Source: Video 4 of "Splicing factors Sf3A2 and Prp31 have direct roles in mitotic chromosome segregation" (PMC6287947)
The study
The authors ask whether two splicing factors, Sf3A2 and Prp31, act in cell division directly or only through mRNA splicing. One approach is to inject antibodies against each protein into living syncytial Drosophila embryos, where many nuclei share one cytoplasm, and film the mitoses.

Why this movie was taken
It is the mock-injected control for the antibody-injected embryos. Controls received no anti-splicing-factor antibody; the paper describes the control injection as BSA in injection buffer in some places and as buffer only in others. Embryos were injected at cycle 10-11, and imaging begins before nuclear envelope breakdown. The embryo expresses histone-RFP (chromosomes) and tubulin-GFP (microtubules). Three panels show the same field: left, merge (histone red, tubulin green); middle, histone alone in grey; right, tubulin alone in grey (grey channels assigned from their match to the merge). Spinning-disk maximum projections of five slices, 22 °C. The printed clock runs from 0 to 300 s, with frames about 4 s apart. Scale bar 10 µm.

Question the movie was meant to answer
How do the chromosomes and microtubules behave over time in a control-injected embryo, and with what timing?

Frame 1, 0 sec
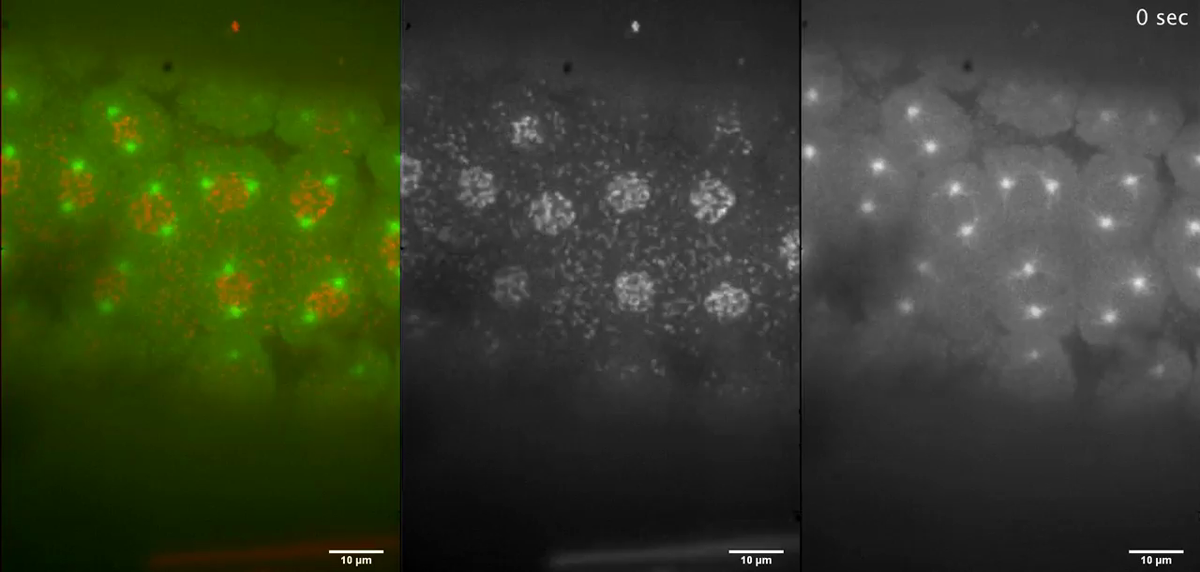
This is a Drosophila embryo before cellularisation, when nuclei divide in near-synchrony within one shared cytoplasm. Each nucleus keeps its own pair of centrosomes and its own cytoplasmic domain, seen here as rounded tubulin-rich islands separated by darker gaps. In these rapid cycles, Cdk1–cyclin B activity normally drives chromosome condensation and opening of the nuclear envelope near the spindle poles. Microtubules then enter, capture kinetochores and build a spindle, and APC/C activity later triggers sister separation. Early embryos rely mostly on maternal products and transcribe little, so acute antibody injection can test whether Sf3A2 and Prp31 act directly in mitosis. This control shows what injection alone permits.

The nuclei are now in prophase. Histone-RFP marks chromatin condensed into thick, separate threads, still spread through round nuclei. Tubulin-GFP is concentrated at two small asters per nucleus, with no spindle between them, so the envelope is probably still largely intact. Most centrosome pairs lie on roughly opposite sides, but one nucleus has both on the same side, suggesting that their separation is unfinished or that the pair is seen obliquely. The many histone specks in the cytoplasm are not nuclei; they are probably maternal histone stored on lipid droplets, as known from other work.

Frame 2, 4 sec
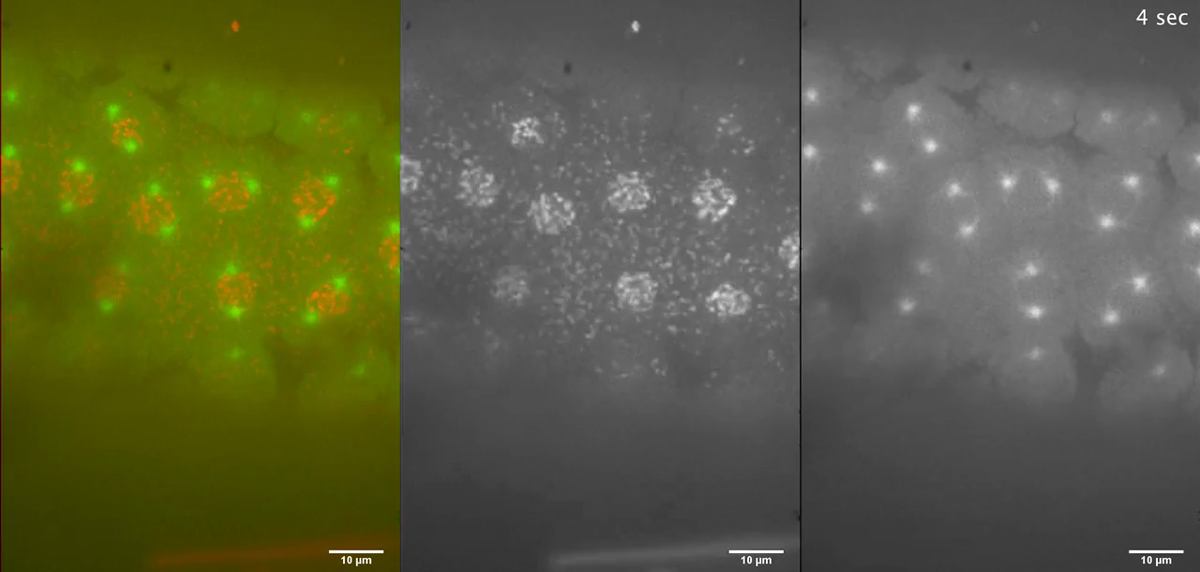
The nuclei remain in prophase, with no visible step toward spindle assembly in these four seconds. Histone-RFP still marks separate condensed threads spread through each round nucleus, and the centrosomes have kept their spacing, including the pair lying on one side of its nucleus. If that pair is still separating, it moves too little to detect over this interval.

Tubulin-GFP remains focused at the asters, and no microtubule bundles cross the chromatin. Faint round outlines in the tubulin signal still mark some nuclei, which fits an envelope that keeps microtubules, and probably much of the free tubulin, outside. The astral rays look shorter and less distinct than before. Astral microtubules do turn over within seconds, but one frame cannot separate that from a slight focus change, and the haze rises even outside the embryo, so it does not report tubulin recruitment.

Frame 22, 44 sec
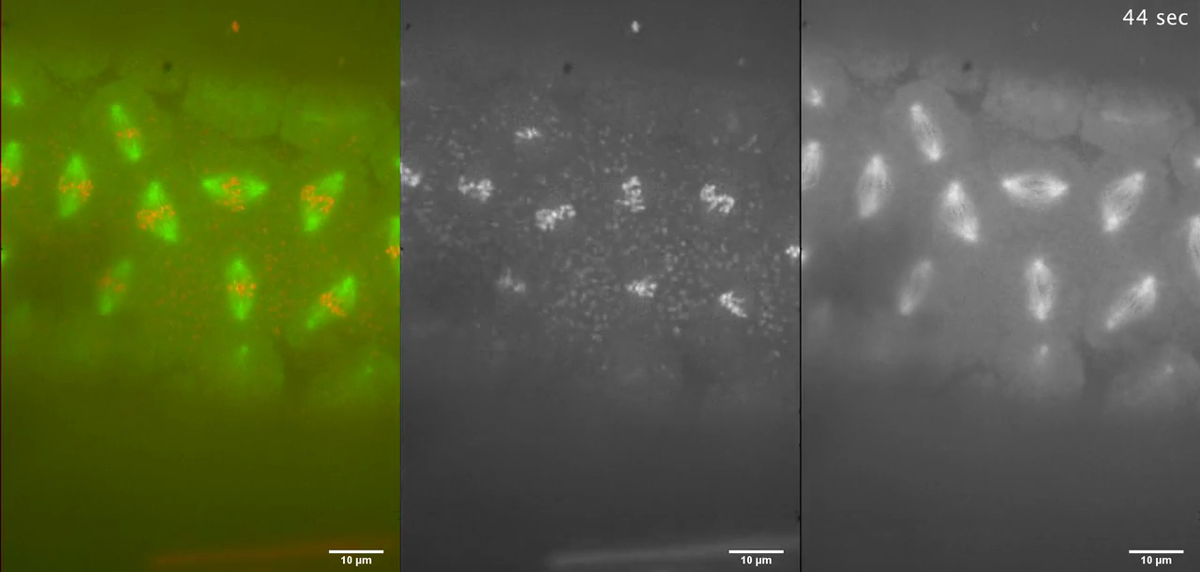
The nuclei have passed from prophase into prometaphase, each building a bipolar spindle within about 20 seconds. At 8 seconds they still looked prophase. By 16 seconds the histone-marked chromosomes were drawing inward in several nuclei while microtubules spread from the asters into the nuclear space, and by 28 seconds nearly every clear nucleus had a spindle. The envelope has therefore probably opened to microtubules, most likely near the centrosomes, although no envelope marker shows this directly. The small lags between nuclei fit near-synchrony under shared Cdk1 control.

From 28 to 44 seconds, tubulin-GFP resolves into continuous fibres between focused poles, while the chromosomes change little. They lie near the equator in ragged clusters rather than tight plates, so congression is probably incomplete; kinetochore capture and motor forces would normally drive it. The poles are now farther apart than the prophase centrosomes were. The one-sided centrosome pair also made a bipolar spindle, its chromosomes slightly off-axis, so that starting geometry did not block assembly.

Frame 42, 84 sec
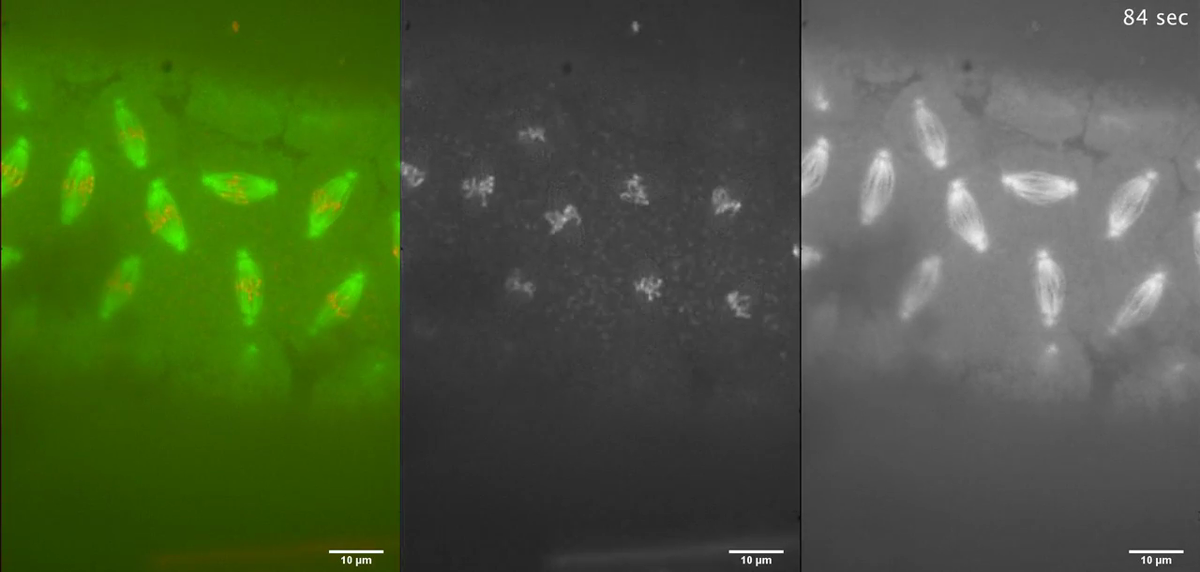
The spindles lengthen and their microtubules become ordered, while the sister chromatids stay together. Poles move apart steadily, from about 9.5 to 12.7 µm in the clear spindles, or roughly 0.08 µm/s. In other studies of fly embryos, kinesin-5 sliding of antiparallel microtubules and dynein pulling on astral microtubules push the poles outward against kinesin-14 (Ncd); a similar balance probably acts here. Tubulin-GFP now resolves into separate longitudinal bundles, probably kinetochore fibres plus overlapping interpolar bundles, and centrosomes stand out as small foci beyond the tapered spindle ends.

The chromosomes remain near the equator but have not tightened into flat plates. Their clusters rearrange, and several become more extended along the spindle axis as arms project poleward. No cluster splits into two sister sets, so this is late prometaphase or an uneven metaphase, not anaphase, and pole separation is not chromosome segregation. The histone signal dims on chromosomes and cytoplasmic specks, but equally outside the embryo, so it reports neither decondensation nor histone loss.

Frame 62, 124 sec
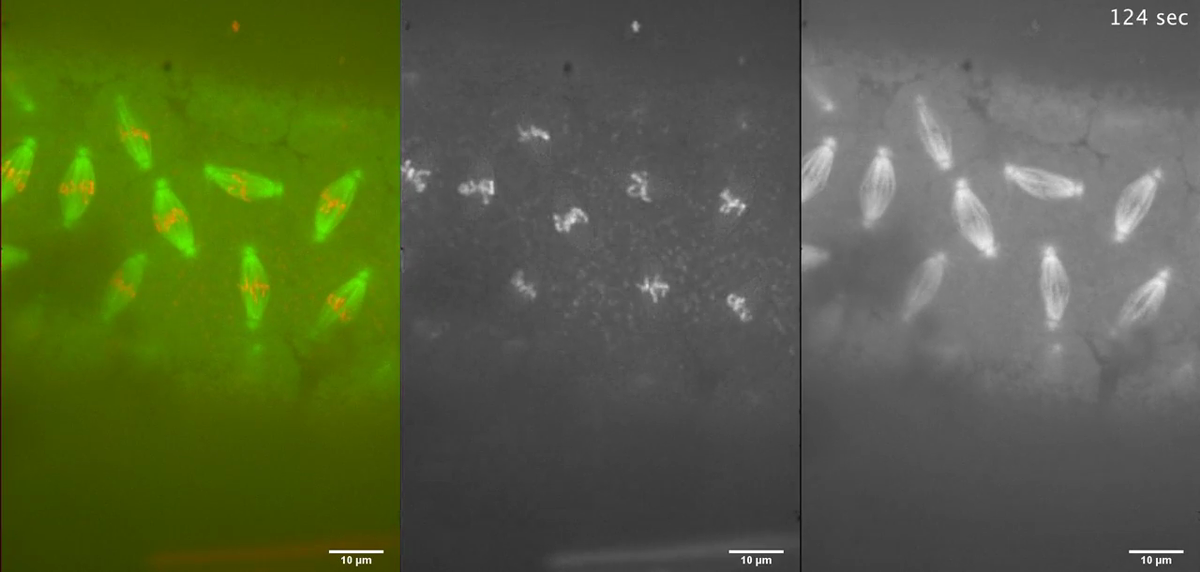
The spindles approach a metaphase steady state, with the chromosomes gathering at the equator and sister chromatids still held together. Histone-RFP now forms narrower bands across several spindles, most clearly where arms that had splayed along the axis draw in over the 40 seconds. Other clusters stay bent or keep arms projecting poleward, so alignment remains uneven between nuclei. This probably reflects kinetochore microtubules balancing sister pairs between the poles, with chromokinesins pushing on arms.

Pole separation continues but slows: clear spindles gain only about 1 µm, reaching about 13.7 µm, against roughly 3 µm in the previous interval. Outward sliding and inward forces are probably nearing balance. One spindle also tilts by several degrees without losing its shape, as if pulled or carried by the shared cytoplasm. Tubulin-GFP bundles persist from pole to pole, and no nucleus shows two separating chromatid sets. Cohesin is therefore probably still intact, with APC/C activation of separase yet to come.

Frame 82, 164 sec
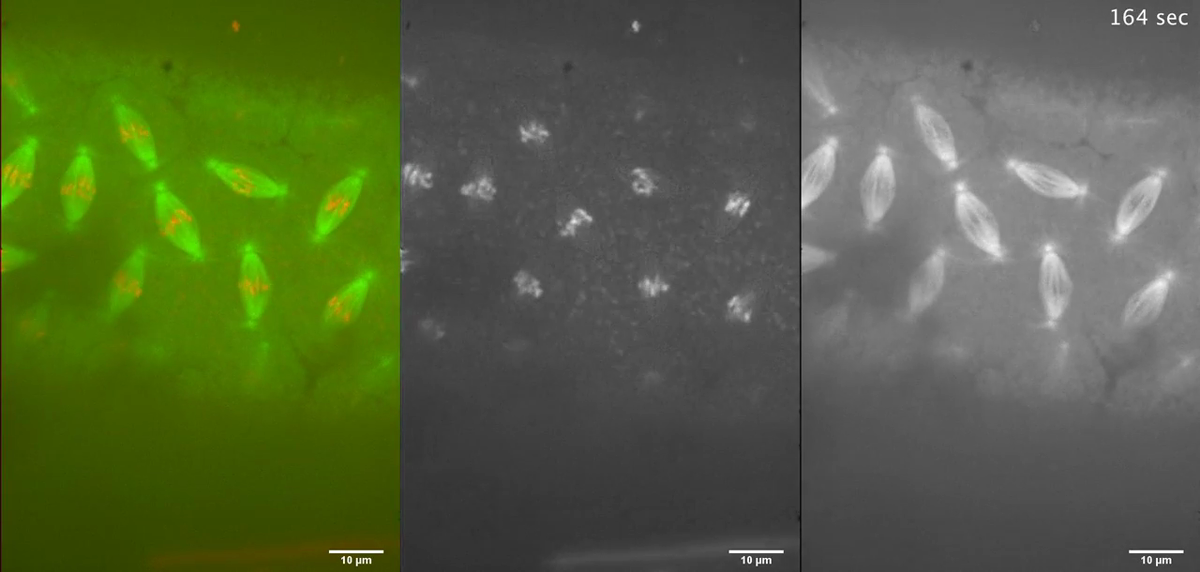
The nuclei hold metaphase for roughly another 30 seconds, then begin to enter anaphase, not quite together. Until about 152 seconds alignment still improves: several clusters tighten along the spindle axis, most clearly in the vertical spindle, while the poles creep apart by only about 0.6 µm. Pole-directed forces are therefore near balance, with cohesin still resisting them. At 156–160 seconds histone-RFP in the nucleus at the lower right starts to spread along its spindle. By 164 seconds that spread is clear there and slight in about four others, whose lengthwise strands thicken toward both poles, and most clusters have narrowed across the spindle. The bent central cluster still looks metaphase-like.

This fits APC/C activating separase, so that sister kinetochores start poleward while arms trail at the equator. Two chromatid sets are not yet resolved, and a small focus shift could add blur, but blur alone would not follow each spindle's own axis. The short lags fit a shared cytoplasmic signal acted on at slightly different times. Tubulin-GFP bundles persist and poles stay about 14–15 µm apart, so any separation begins without marked spindle elongation. Astral microtubules look clearer at several poles.

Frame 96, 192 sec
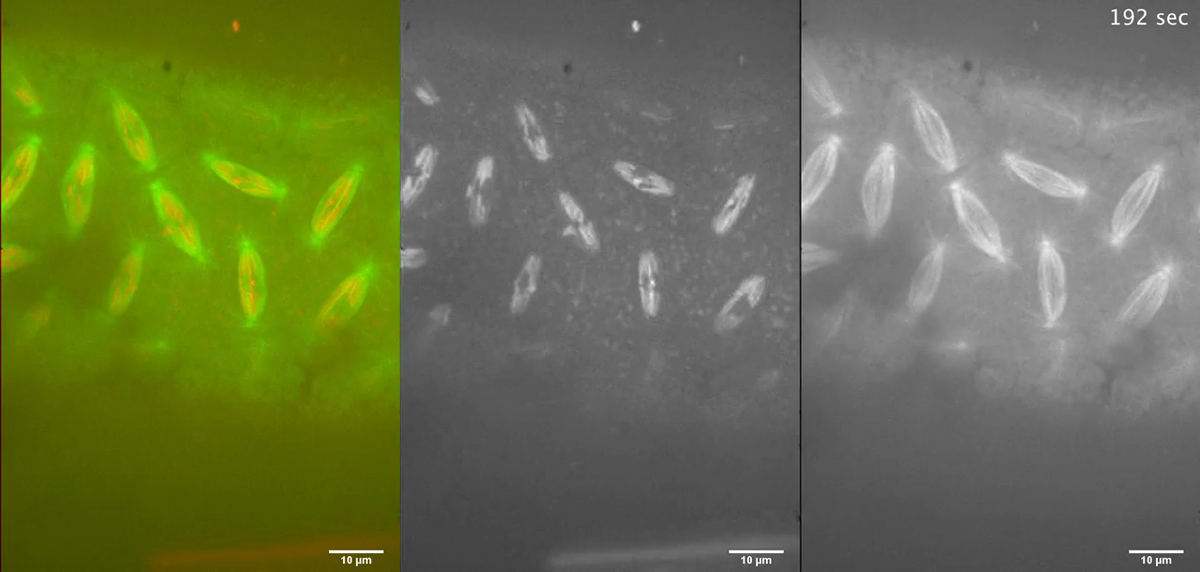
The sister chromatids are now moving poleward in anaphase A, which confirms the onset suspected at 156–164 seconds; the last nuclei, including the central one, join by 168–172 seconds. Histone-RFP clusters, about 3.5–4.5 µm long at 164 seconds, lengthen to roughly 11 µm by 192 seconds. Their leading edges therefore advance at about 0.13 µm/s and come within 2–3 µm of the poles. Gaps open near the equator from about 180 seconds, but lengthwise strands still bridge many nuclei. These are probably long arms trailing behind their kinetochores rather than failed separation. One central nucleus has an arm jutting sideways from its equator, probably not yet drawn in.

The poles also start to part from about 172 seconds: clear spindles gain 0.7–2 µm, averaging 14.5 to 15.8 µm. Slow anaphase B elongation thus overlaps anaphase A here, but supplies under a fifth of the chromatids' advance. The rest is approach to the poles at roughly 0.11 µm/s, close to the 3–6 µm/min reported in fly embryos, where kinesin-13s at kinetochores and poles contribute (PMC5372008) and probably drive this motion. Tubulin-GFP bundles persist between the poles, preserving tracks for further elongation. The nuclei stay close to synchrony.

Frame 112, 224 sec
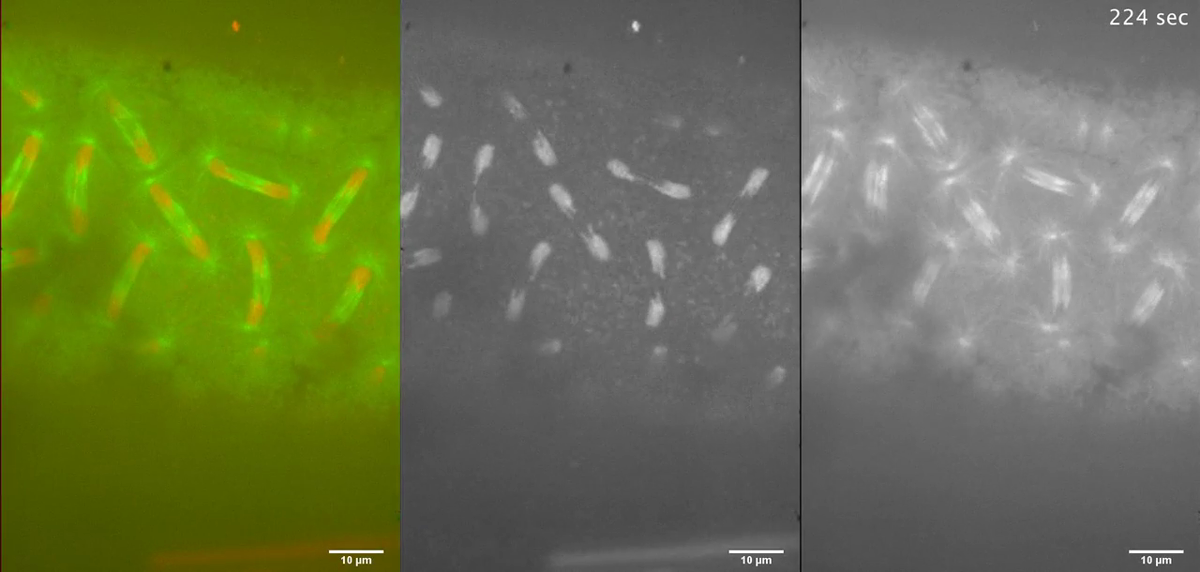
The nuclei complete sister separation as anaphase A gives way to anaphase B and probably early telophase. Histone-RFP resolves into two sets in most clear nuclei by 204–212 seconds, then each set shortens into a compact mass as its trailing arms draw in. The sideways arm in the central nucleus is gathered in by 200 seconds, so it was not a lasting defect. Thin chromatin threads still join a few pairs at 224 seconds, probably the last long arms to clear.

The poles move apart by a further 2 µm or so in clear spindles, fastest between 192 and 216 seconds at about 0.08 µm/s, and have nearly stopped by 224 seconds with sister masses about 11 µm apart. That is close to the roughly 0.1 µm/s reported for anaphase B in fly embryos, where kinesin-5 slides overlapping interpolar microtubules (PMC5192431), which probably acts here. The spindle is remodelled too: tubulin-GFP fades beside the chromatids but persists as bundles between them, while astral rays become longer and clearer. Falling Cdk1 activity probably stabilises the midzone and asters. One bowed spindle fits outward pushing against resistance, but cytoplasmic flow could also bend it.

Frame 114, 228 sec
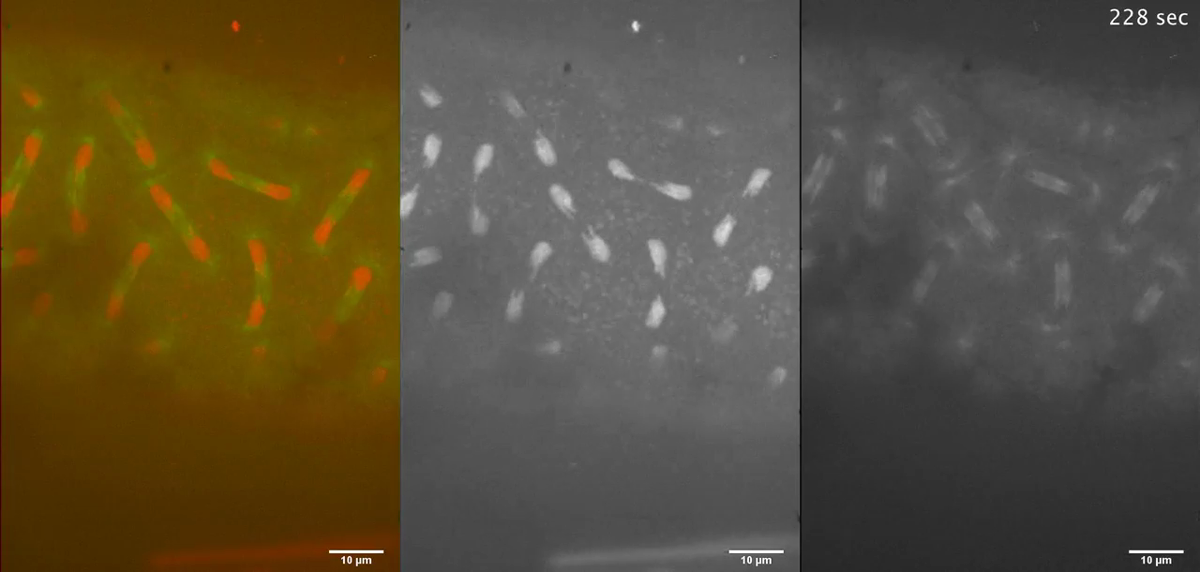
The nuclei remain in late anaphase B or early telophase, with no clear new step in these four seconds. The sister masses still drift apart slightly, by a few tenths of a micrometre, although the poles have all but stopped. Histone-RFP still shows thin chromatin threads joining a few pairs, so the last long arms have probably not fully cleared.

The spindles have not disassembled, although tubulin-GFP drops sharply everywhere. The loss is just as abrupt in the background outside the embryo while histone-RFP holds steady, so it reflects illumination or detection rather than depolymerisation. Beneath it, the central bundles keep their position and lengthwise striations between the chromatid masses, and shorten only slightly, to about 8 µm, as microtubules beside the chromatin are lost. The asters still mark the poles. The astral rays are harder to follow, but at this signal level that cannot be read as shortening. The persistent central bundles fit a midzone of overlapping antiparallel microtubules, which in fly embryos is organised by Feo and the kinesin-4 KLP3A (PMC5192431) and can hold the sister nuclei apart as they begin to re-form.

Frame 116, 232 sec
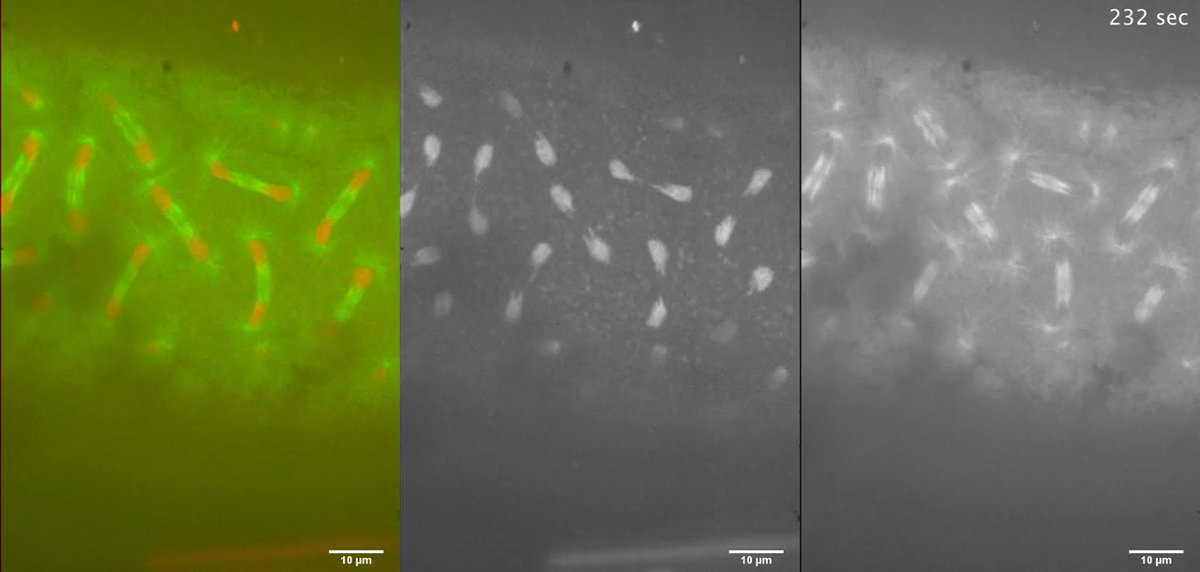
The nuclei remain in late anaphase B or early telophase, with both halves of the division apparatus intact. Tubulin-GFP recovers within four seconds, inside and outside the embryo alike, which supports the earlier reading that the dip was in illumination or detection, not depolymerisation. Central bundles return at the same positions and only a few tenths of a micrometre shorter, continuing a slow trimming of their ends, and long astral rays are clear again, so neither had disassembled.

Microtubules now form two separate populations: a central bundle between the sister masses, and asters whose rays partly curve around the poleward side of the chromatin. The chromatin lies in the tubulin-poor gap between them, consistent with kinetochore fibres having largely shortened away. The central bundles' forked ends suggest microtubules run along the sides of the chromatin. Histone-RFP masses are nearly at their final spacing of about 12 µm, and fine threads still link a few pairs, so the last arms have probably not fully cleared.

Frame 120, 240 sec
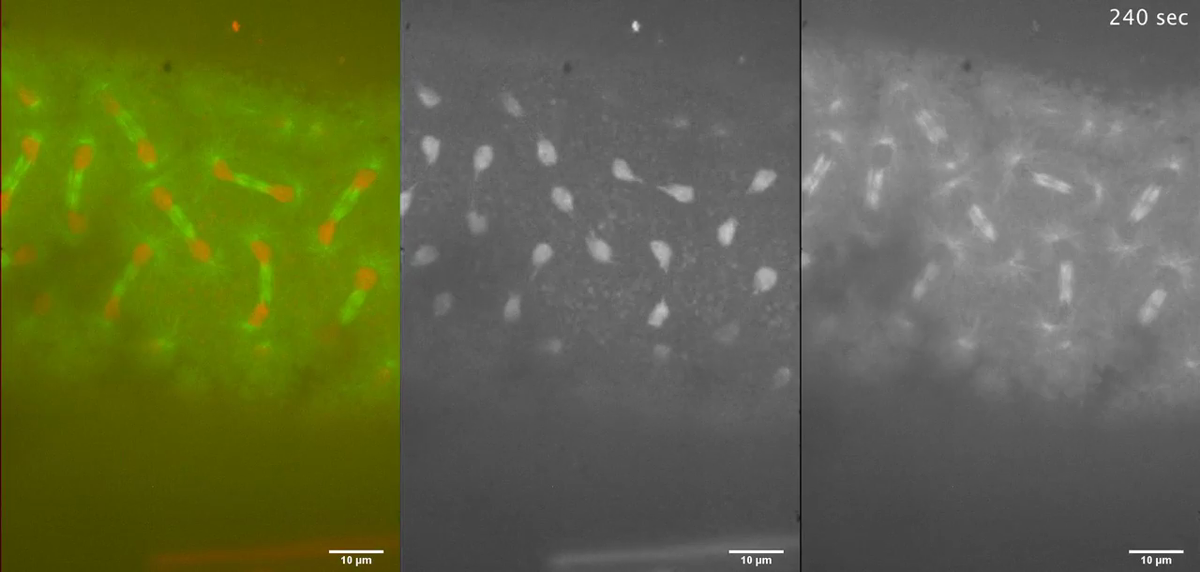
The sister nuclei continue into telophase, their chromatin rounding up while the central spindle holds them apart. Histone-RFP masses become smoother and more oval or teardrop-shaped between 232 and 240 seconds as several trailing arms shorten, although fine tails remain on others. The threads between pairs thin or recede, which supports slow clearance of long arms rather than lasting bridges. Sister spacing settles near 12 µm and the poles no longer part, so anaphase B elongation has ended and rounding goes on without it.

Tubulin-GFP bundles become narrower and slightly shorter, and their forked ends less distinct, perhaps as microtubules flanking the chromatin are lost and the midzone overlap is bundled. The overall tubulin signal also falls, so brightness alone does not show disassembly. Near one upper-left spindle end, and more faintly at several others, a rounded tubulin-poor space with a brighter rim now surrounds the chromatin. This fits the start of nuclear re-formation, but dense chromatin could also exclude tubulin, and no marker reports the envelope.

